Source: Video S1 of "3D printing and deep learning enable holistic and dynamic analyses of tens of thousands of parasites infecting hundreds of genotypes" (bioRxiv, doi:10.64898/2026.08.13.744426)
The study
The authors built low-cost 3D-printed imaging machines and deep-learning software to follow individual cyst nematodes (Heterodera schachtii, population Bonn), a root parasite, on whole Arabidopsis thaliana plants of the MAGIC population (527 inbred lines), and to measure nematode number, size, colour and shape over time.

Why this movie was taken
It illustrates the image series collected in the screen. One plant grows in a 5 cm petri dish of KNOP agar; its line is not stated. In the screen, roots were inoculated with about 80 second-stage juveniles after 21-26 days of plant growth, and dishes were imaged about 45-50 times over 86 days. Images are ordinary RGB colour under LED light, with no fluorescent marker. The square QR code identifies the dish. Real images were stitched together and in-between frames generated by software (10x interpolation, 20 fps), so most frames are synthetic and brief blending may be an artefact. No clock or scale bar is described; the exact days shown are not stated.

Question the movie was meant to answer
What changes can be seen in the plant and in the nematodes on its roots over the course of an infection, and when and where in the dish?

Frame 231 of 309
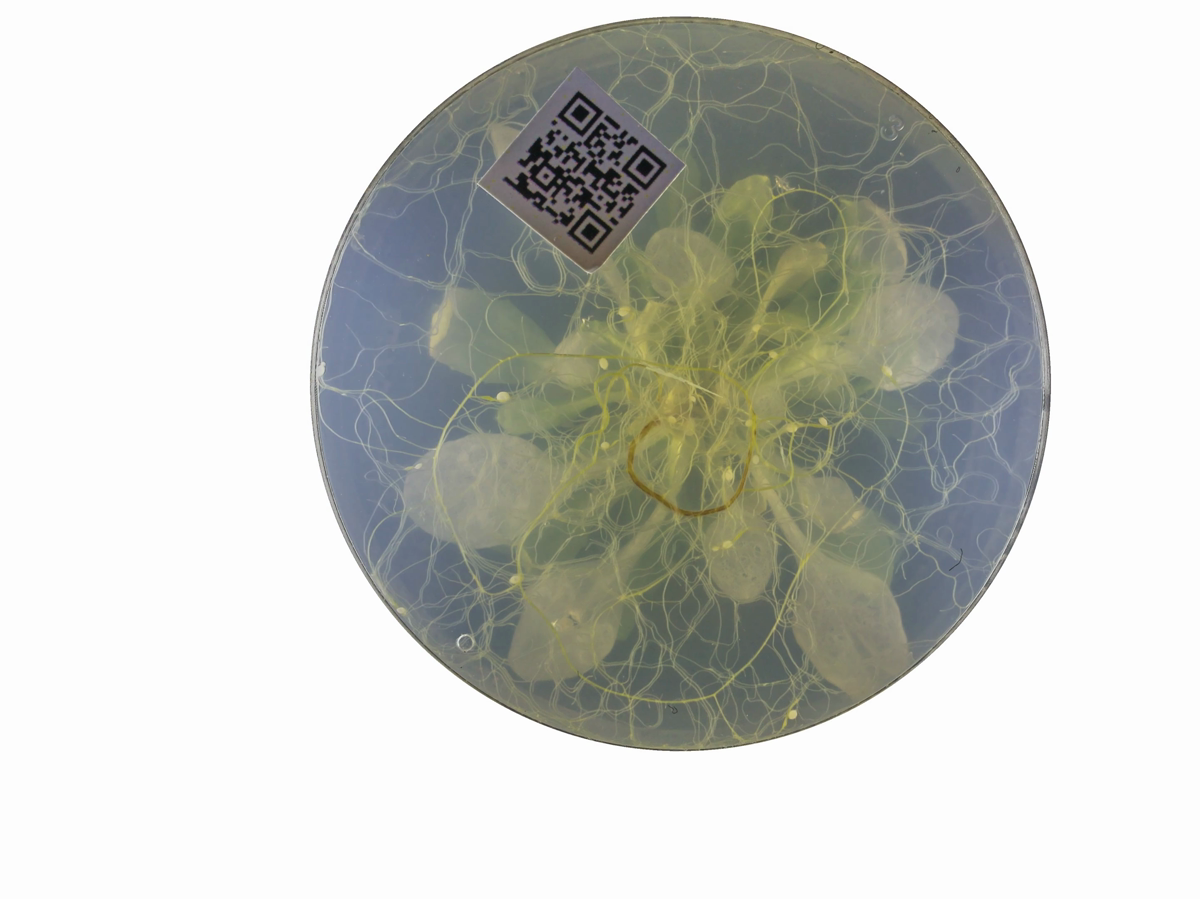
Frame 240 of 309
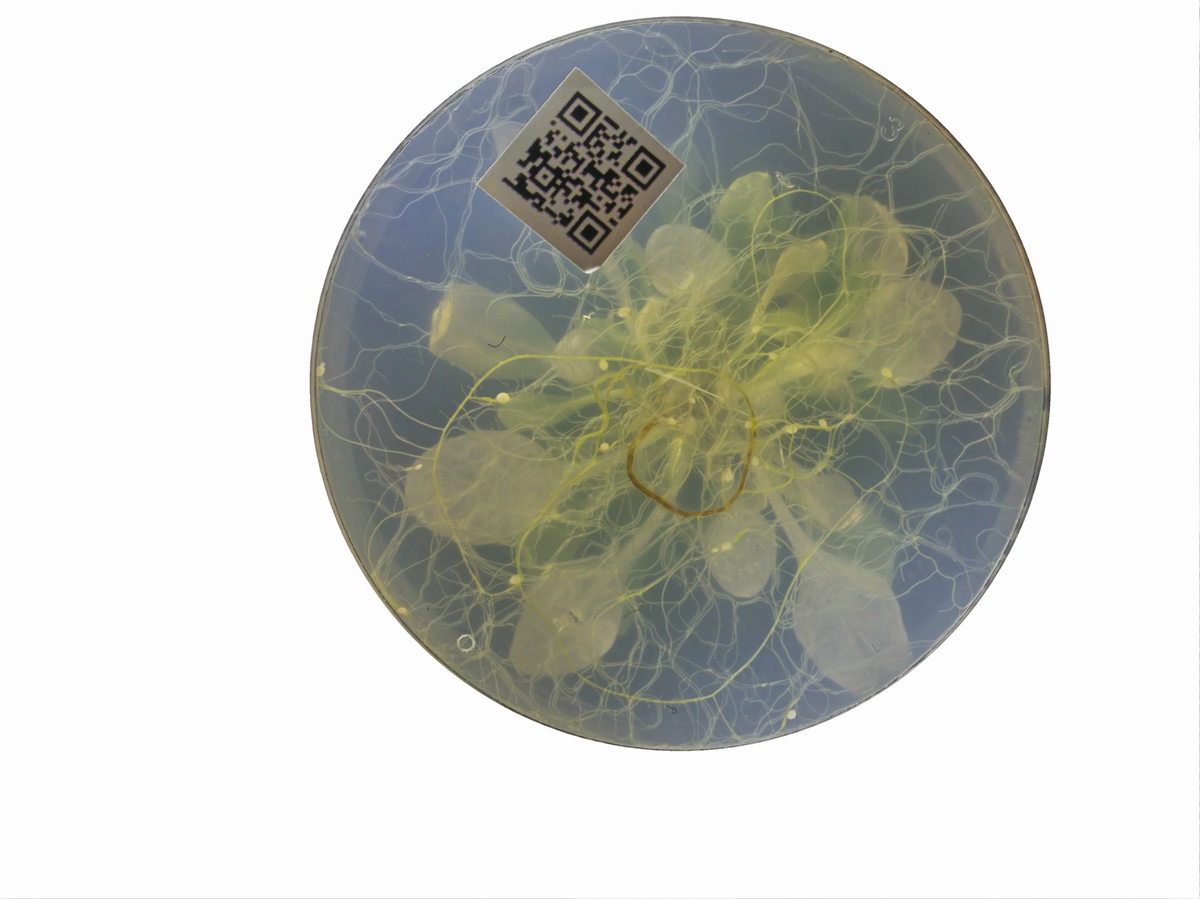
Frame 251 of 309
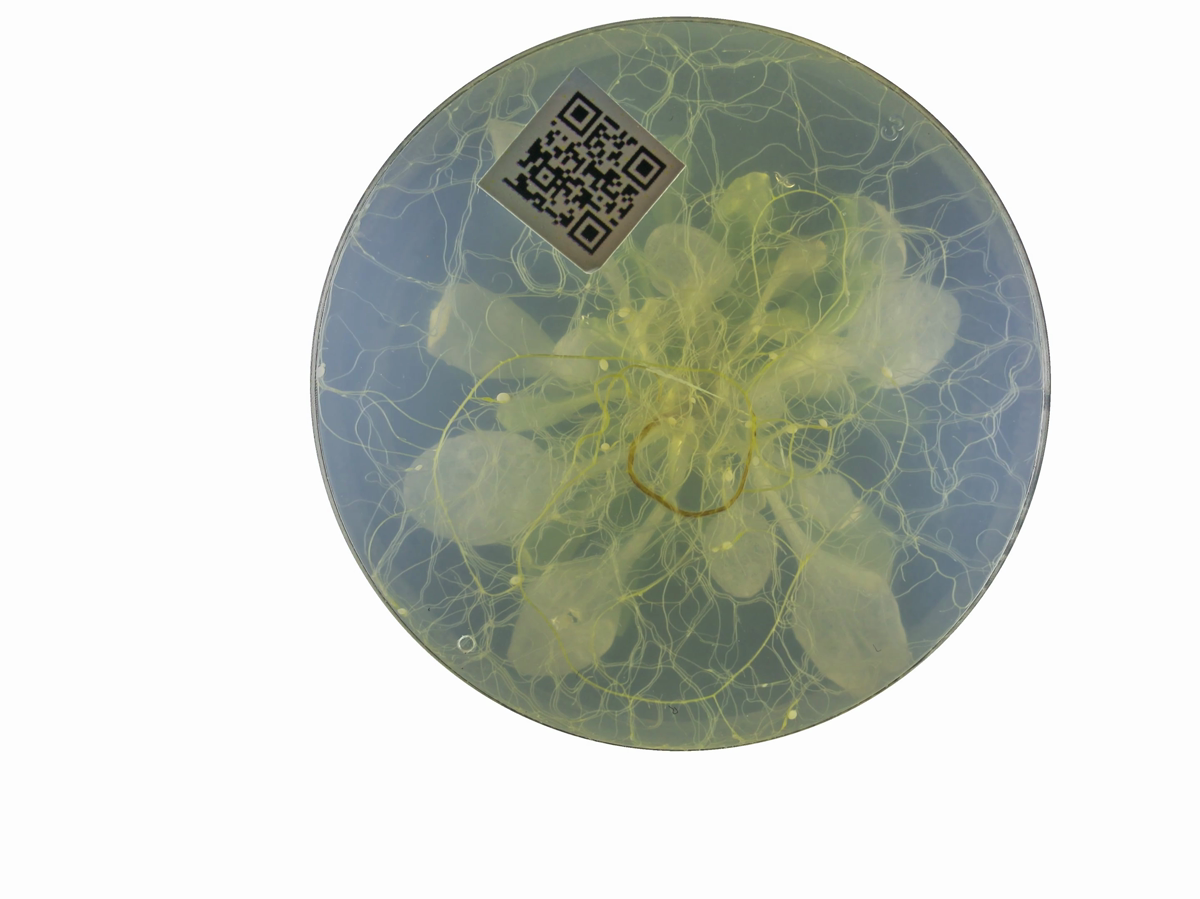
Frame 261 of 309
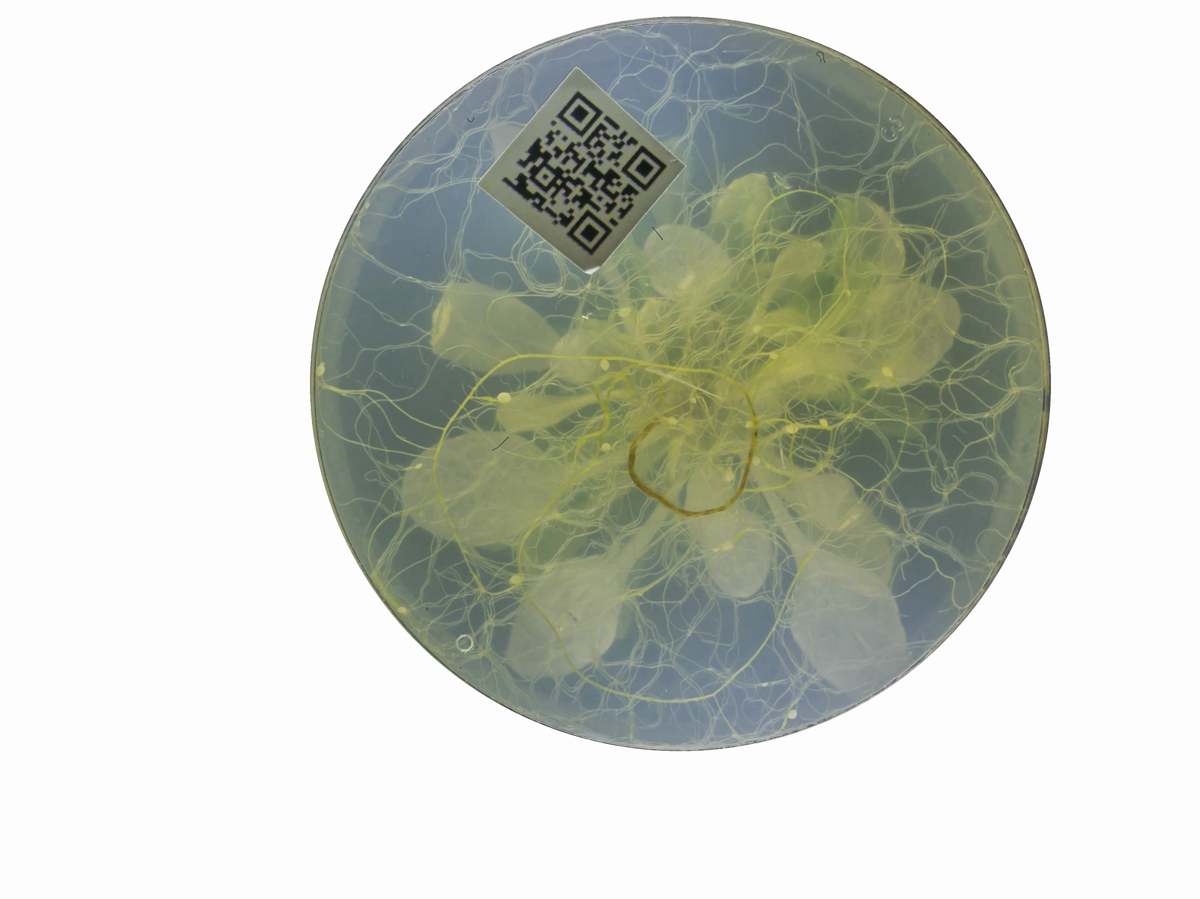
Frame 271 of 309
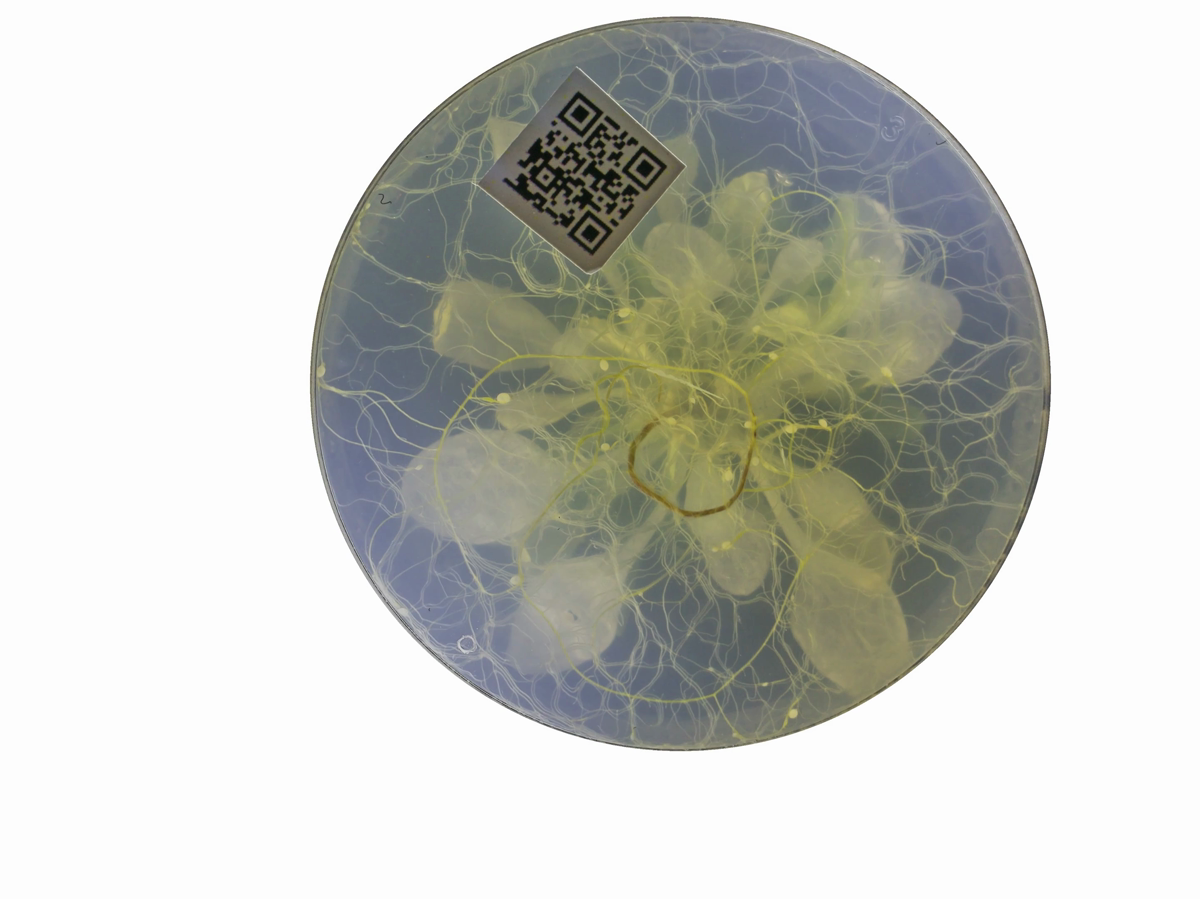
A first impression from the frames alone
A late cohort of small bodies grows on peripheral roots after the first females have stopped enlarging. Seen: small pale bodies appear from about frame 231 on roots that filled the edge late. One near the lower rim grows from about 0.4 by 0.25 to 0.6 by 0.45 mm between frames 271 and 309, while crown females stay constant. Established: cyst nematodes can complete more than one generation, and eggs in pale females can already hatch. Inference: they may be offspring of the first females, though delayed juveniles from the inoculum fit too. If they are offspring, late counts in a long screen mix generations and measure reproduction as well as first infection.

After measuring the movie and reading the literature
A second wave of worms on late roots
Late in the movie about 15 new worm bodies appear, mostly near the dish edge, after the first worms have nearly stopped growing; the paper already points to this movie as showing a second generation re-infecting the same plant, though parentage is untested.

What cannot be tested comes first. No early females were removed, no juveniles were followed, and there is no second movie or clock. Parentage is inferred.

The late bodies are real. Most frames are synthetic; image sharpness repeats every ten frames, so I used frames 1, 11, up to 301, and 309. At the lower rim, body A is absent at frame 201, a spindle at 211-221 and a body of 0.62 x 0.46 mm at 309. In strips read by eye, at least 16 early bodies first show between about frames 11 and 141, and 15 late ones between about 211 and 291. The interval from 151 to 201 is not perfectly clean: a small bump appears on one rim female at 191 and is gone by 281. The early females have slowed rather than stopped; several gain area after frame 161. Eleven of 15 late bodies lie at least 19 mm from the centre, against 3 of 16 early ones, but four late ones are interior.

A second generation is the best explanation, at about 80%. Five of 14 late bodies checked sit on roots that reached the place only after about frame 171, so those juveniles invaded late. For eight of 14 a root was already there, and slow development remains open. If the images follow the days in Fig. 1C, my inference, late bodies show from about 50 dpi and invasion was near 38 dpi or later. Females of this species taken from cabbage at 3, 4 and 5 weeks released 11, 108 and 274 juveniles in six days, so hatch in time is plausible. Against this, on the same dates the first wave spans some 25 days and the gap only about 12, so the gap alone does not separate generations; delayed inoculum keeps about 17%.

The paper has the claim. It says roundness at 41 versus 64 dpi is 'indicative of a second generation of nematodes re-infecting the same host (see also Video S1)'; Fig. 2D shows the shoulder at 64 dpi. It calls bodies at 41 dpi first generation and uses the 64/41 number ratio, so the mixing of generations in late counts is already recognised. What remains is small: onset and position of bodies in one dish. Decisive test: across the screen, split Fig. 4Bi by appearance time and correct for new root, and in new dishes remove early females before eggs mature.

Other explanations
1. Delayed juveniles from the roughly 80 inoculated, about 17%. For: the first wave is itself long; 8 of 14 late bodies are on roots already present. Against: 5 of 14 are on roots arriving after frame 171, which needs unfed juveniles to remain infective for about six weeks (date inferred). Not excluded.
2. Early bodies brought into view late by roots, leaves or focus, about 2% for most. Against: A, B and the tag-side bodies arise where earlier images show empty agar or bare root. Possible for (782,226), (777,542), (791,598) and (674,469), which are partly covered.
3. Bubble, root bud or interpolation artefact, about 1%. Against: persistent over several real images; the ring-shaped bubble by the tag looks different.
4. Late bodies lie outward simply because new root tissue is there. Compatible with either generation; not tested.

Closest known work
Nearest: the source preprint 10.64898/2026.08.13.744426 (opened in passages and figures): same claim, same movie. Left over here: onset counts and positions in one dish.
PMC8266893 (opened in passages): H. schachtii on Arabidopsis over two generations, but juveniles from first-generation cysts were used to inoculate plants.
PMC8015330 (opened in passages): juvenile hatch from females of known age, plants grown on cabbage; timing only.
PMC9743603 (opened in passages): the earlier imaging tower; females visible from 21 dpi; no second generation in the passages returned.
Searches in checks (titles and abstracts) showed no paper timing unaided re-infection of one Arabidopsis plant.

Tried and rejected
Automatic blob census: 291 candidates, mostly root crossings and QR corners, so its onset times are not used as counts; it also put (791,598) at frame 111 although it shows only roots until about 281. Automatic sizing failed on clustered roots: (642,594), (954,340), tag1, (621,311), and crown W at 261 and 309. No formal two-peak test: one dish and by-eye onsets. My first statement that all tag bodies sit on new roots was wrong: (406,170) sits on a root present by frame 121. The first full-stack load ran out of memory.

